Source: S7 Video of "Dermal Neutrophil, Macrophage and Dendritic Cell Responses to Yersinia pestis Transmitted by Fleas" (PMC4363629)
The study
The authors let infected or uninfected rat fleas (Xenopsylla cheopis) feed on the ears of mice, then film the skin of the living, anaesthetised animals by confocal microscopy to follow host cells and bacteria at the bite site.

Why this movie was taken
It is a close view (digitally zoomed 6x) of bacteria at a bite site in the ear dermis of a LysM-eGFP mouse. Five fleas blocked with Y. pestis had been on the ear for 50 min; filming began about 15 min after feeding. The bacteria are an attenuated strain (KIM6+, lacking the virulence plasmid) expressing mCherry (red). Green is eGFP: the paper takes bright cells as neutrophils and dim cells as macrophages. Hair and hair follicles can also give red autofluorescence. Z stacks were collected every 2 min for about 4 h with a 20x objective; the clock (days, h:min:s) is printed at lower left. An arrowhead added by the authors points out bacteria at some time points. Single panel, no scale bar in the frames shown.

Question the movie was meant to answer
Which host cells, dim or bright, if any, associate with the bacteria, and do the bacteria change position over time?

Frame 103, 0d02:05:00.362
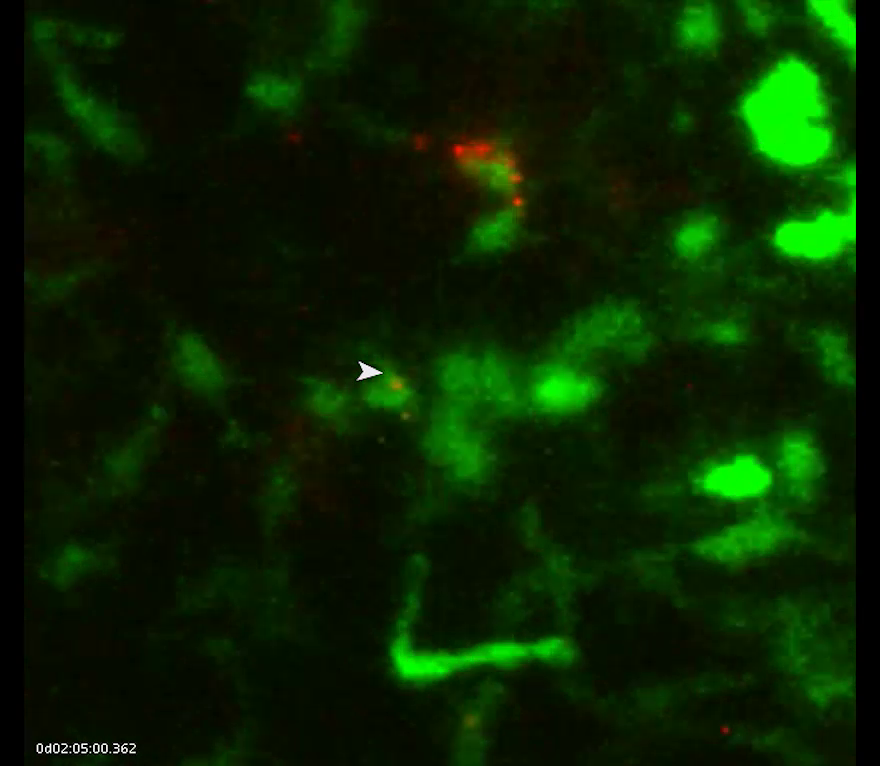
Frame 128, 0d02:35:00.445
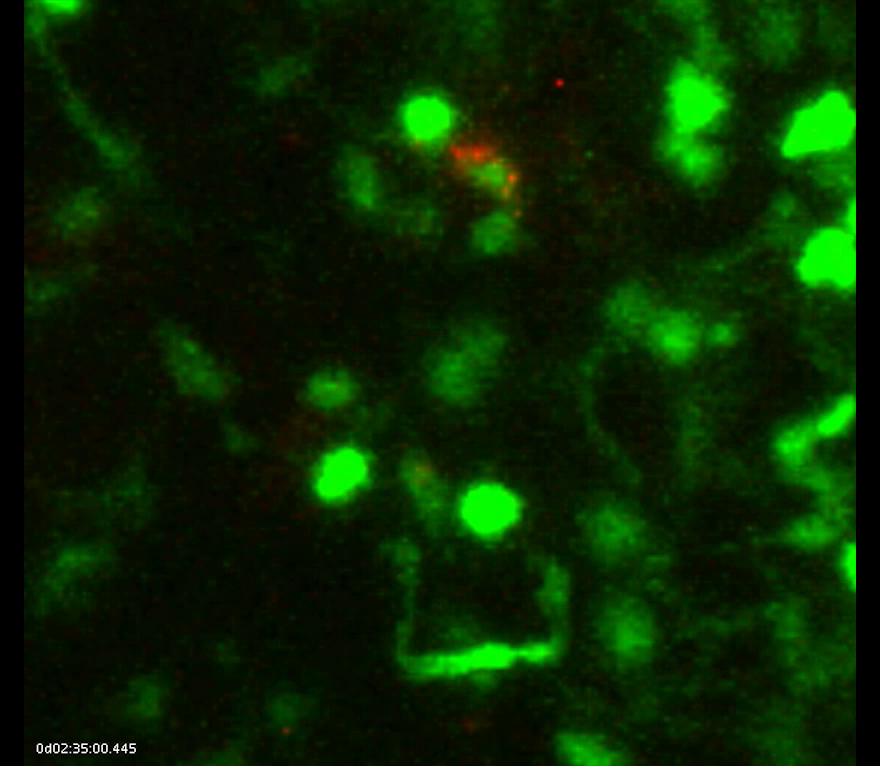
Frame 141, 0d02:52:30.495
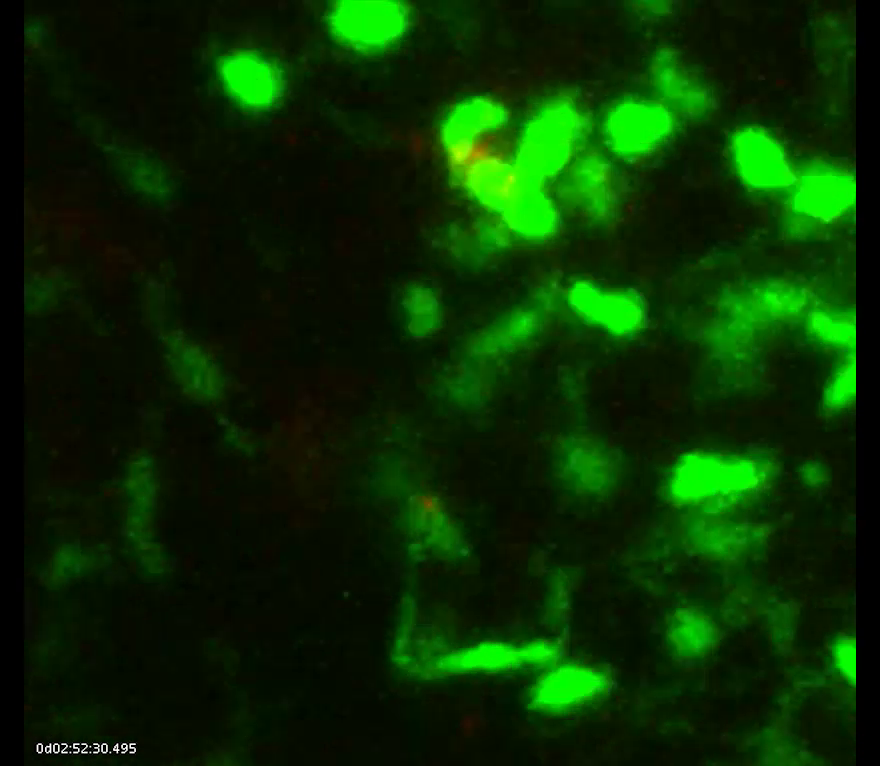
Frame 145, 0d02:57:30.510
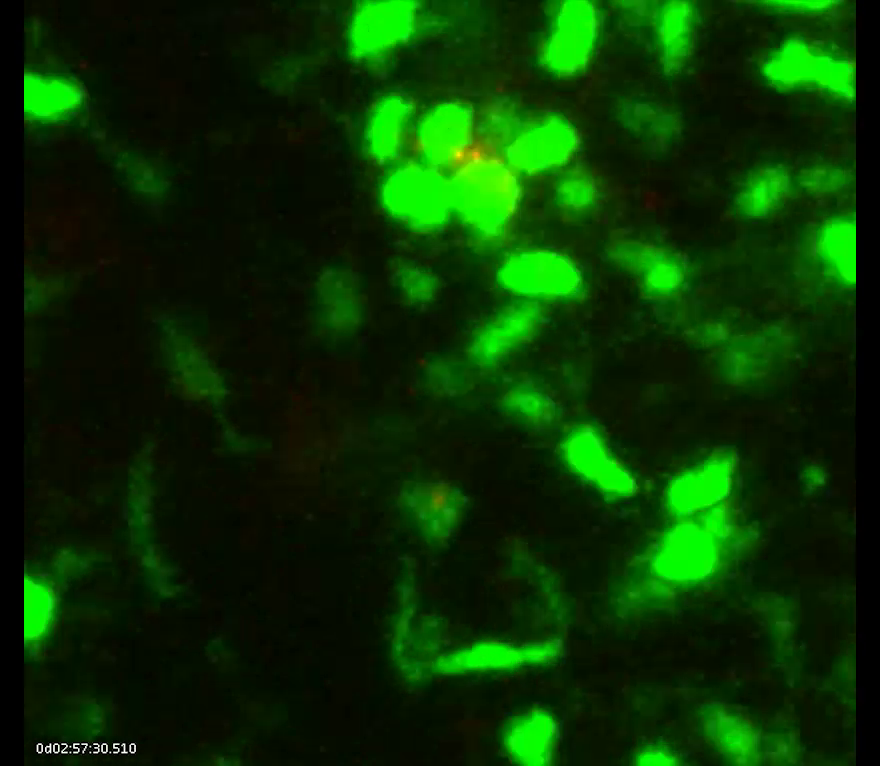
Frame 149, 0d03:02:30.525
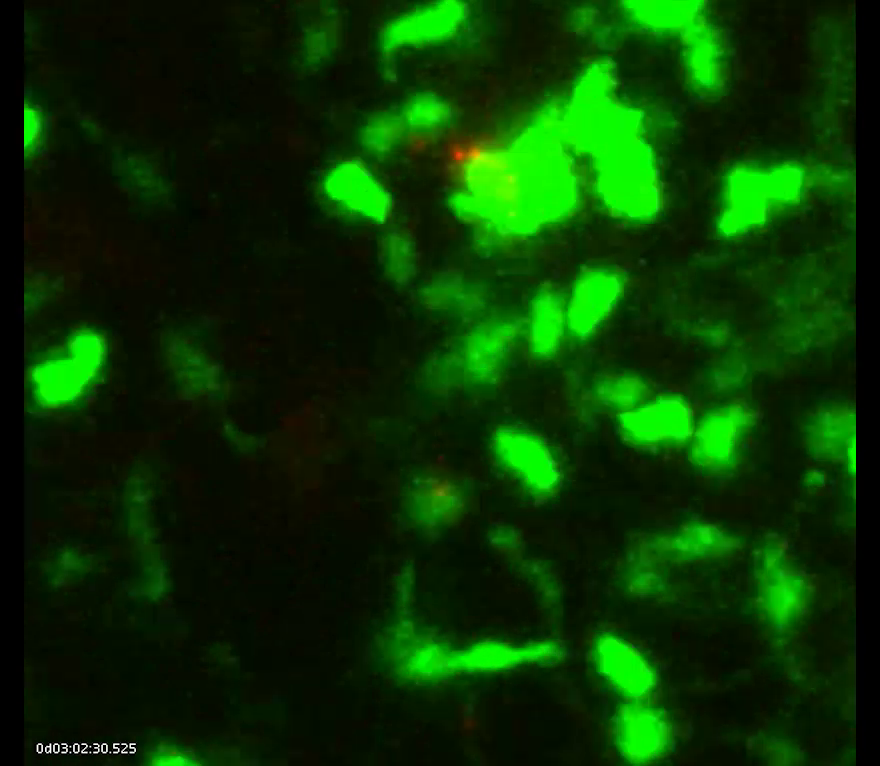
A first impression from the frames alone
Neutrophils repeatedly contact the bacteria-bearing dim cell but leave its cargo, while the stationary deposit is swarmed. Seen: bright cells press on or overlie the carrier at about 1:45, 2:42, 3:30 and 4:00, and mCherry stays with the dim cell each time. Over the same period the deposit, which also overlaps dim cells, draws a persistent swarm. Inference: bacteria inside a mobile phagocyte may be hidden from neutrophils, or too few to trigger a swarm, whereas the deposit may contain exposed bacteria, dying cells or wound signals. Stacked depth could also fake the contacts.

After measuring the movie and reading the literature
Neutrophils pass a bacteria-carrying cell, perhaps by chance
In mouse skin bitten by plague-carrying fleas, neutrophils briefly overlapped one cell carrying a bacterial speck four times and moved on, which cannot be told from chance passage, while the main bite deposit was later covered by a lasting neutrophil cluster of a kind that can also form at a bite with no visible bacteria.

What this movie cannot show comes first. It is a stack shown flat, with one carrier cell, so same-depth contact, whether the bacteria are inside, and any transfer are untested.

What is seen: most red bacteria stay at the bite, but one speck moves off with a dim green cell, taken by the authors to be a macrophage. I tracked it over 56 time points. Bright cells, taken to be neutrophils, come within about 3 um in four brief visits, at about 1:45, 2:40, 3:30 and 4:00, covering 5 time points within 4 um. The red is with the dim cell again afterwards. After the 3:30 visit it is 25% dimmer, inside ordinary variation. The deposit is nearly free of bright cells until about 2:40, then reaches about 90% cover. So the first two visits came before the swarm, and the contrast holds only late.

Does the carrier differ from its surroundings? When its path is moved to 1500 other places, bright cells are near as often (5 time points against a mean of 4.5) and for about as long. A second test against other dim spots leans the other way: 1 new approach in 48 chances against 2.9 expected, and fewer than expected in all nine settings tried. With 0 to 2 events per setting, neither exact chance nor mild avoidance can be established. Dwell time cannot be compared.

Nor does the swarm prove that exposed bacteria are the lure. A compact mass forms in S3, with no visible bacteria (Fig 3B); S2, also without bacteria, gathers only a loose group; S4, with few bacteria, gathers a handful of cells by 2:59. Large swarms occur in 3 of 5 other movies. Yet in Fig 2 transmitted bites score above uninfected ones, so bacteria probably matter in general. Red area at the deposit also stays after swarming, so leaving the cargo is not special to the carrier.

The paper reports the carrier, movement with dim cells in 4 of 7 experiments and with bright cells in 1 of 7, and a possible preference for macrophages. I did not find the visits there. The nearest other paper is sand-fly Leishmania, where parasites away from the swarm show little or no neutrophil association. What is new is four brief overlaps with one cell.

My reading is incidental passage, about 65%; real contact with too small a stimulus, about 20%; true hiding, about 8%. Settling it needs depth views, many carriers, matched dim cells, and a label for extracellular bacteria.

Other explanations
1. Real contact, too few bacteria to hold neutrophils. For: the carrier shows one or two red spots; recruitment appeared to correlate with bacterial number in the paper (Fig 2); S4, low dose, has no large swarm by 2:59. Against: no depth; S3 swarm without visible bacteria; one low-dose experiment in Fig 2 scores about 2.3, like a moderate one. About 20%.
2. Bacteria hidden inside the phagocyte. For: red moves with the dim cell for over 2 h, so inside or firmly attached; the dim-spot test leans to fewer approaches; macrophage shelter is known for a fungus. Against: visits not distinguishable from chance by the moved path; internalisation and same depth unshown; red also largely stays in the swarmed deposit. About 8%.
3. Part of the cargo taken by a neutrophil between time points. For: red lies over a bright cell at frame 134; 25% drop after frame 174. Against: the drop is within ordinary variation; no red seen in the departing cells. About 5%.
4. Display artefact. Green saturates and frames are duplicated, but the focus is separate in the red channel. About 2%.

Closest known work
PMC4363629 (source, opened): same movie; carrier and deposit association reported, visits not analysed.
PMC7660907 (opened, passages): the nearest other paper. Sand-fly-transmitted Leishmania in mouse ear: parasites away from the neutrophil swarm show little or no neutrophil co-localisation, those near it are often taken up. Same: place relative to the swarm decides association. Differs: a parasite, and neutrophil-to-macrophage transfer. Left as new: only four brief overlaps with one moving Y. pestis-bearing cell.
PMC6010348 (opened, passages): macrophages shelter fungal conidia from neutrophils in zebrafish; shelter is tested there, not here.
PMC8648768 (opened, passages): commentary on swarm control; cites the macrophage cloaking paper, which I did not open.
PMC5965455, PMC7184738: abstracts only; neutrophil response and microbe size or clusters.

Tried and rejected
S7 as an enlargement of S5: weak, unmatched template peaks and clocks differing by milliseconds (01:05:00.187 v .182), so separate recordings. Other red foci as controls: isolated focus near at 1 time point, but faded; bottom focus near at 5 (runs 1, 2, 2), but faint and beside the bright L-shaped structure; two foci near the deposit swarmed (32 and 29 time points). Confounded, not counted. First null included the deposit: obs 4, mean 5.8. The first deposit box was misplaced and replaced. Integrated deposit red in a check rises over time and the deposit centroid shifts with it; discarded as contaminated by green cells.

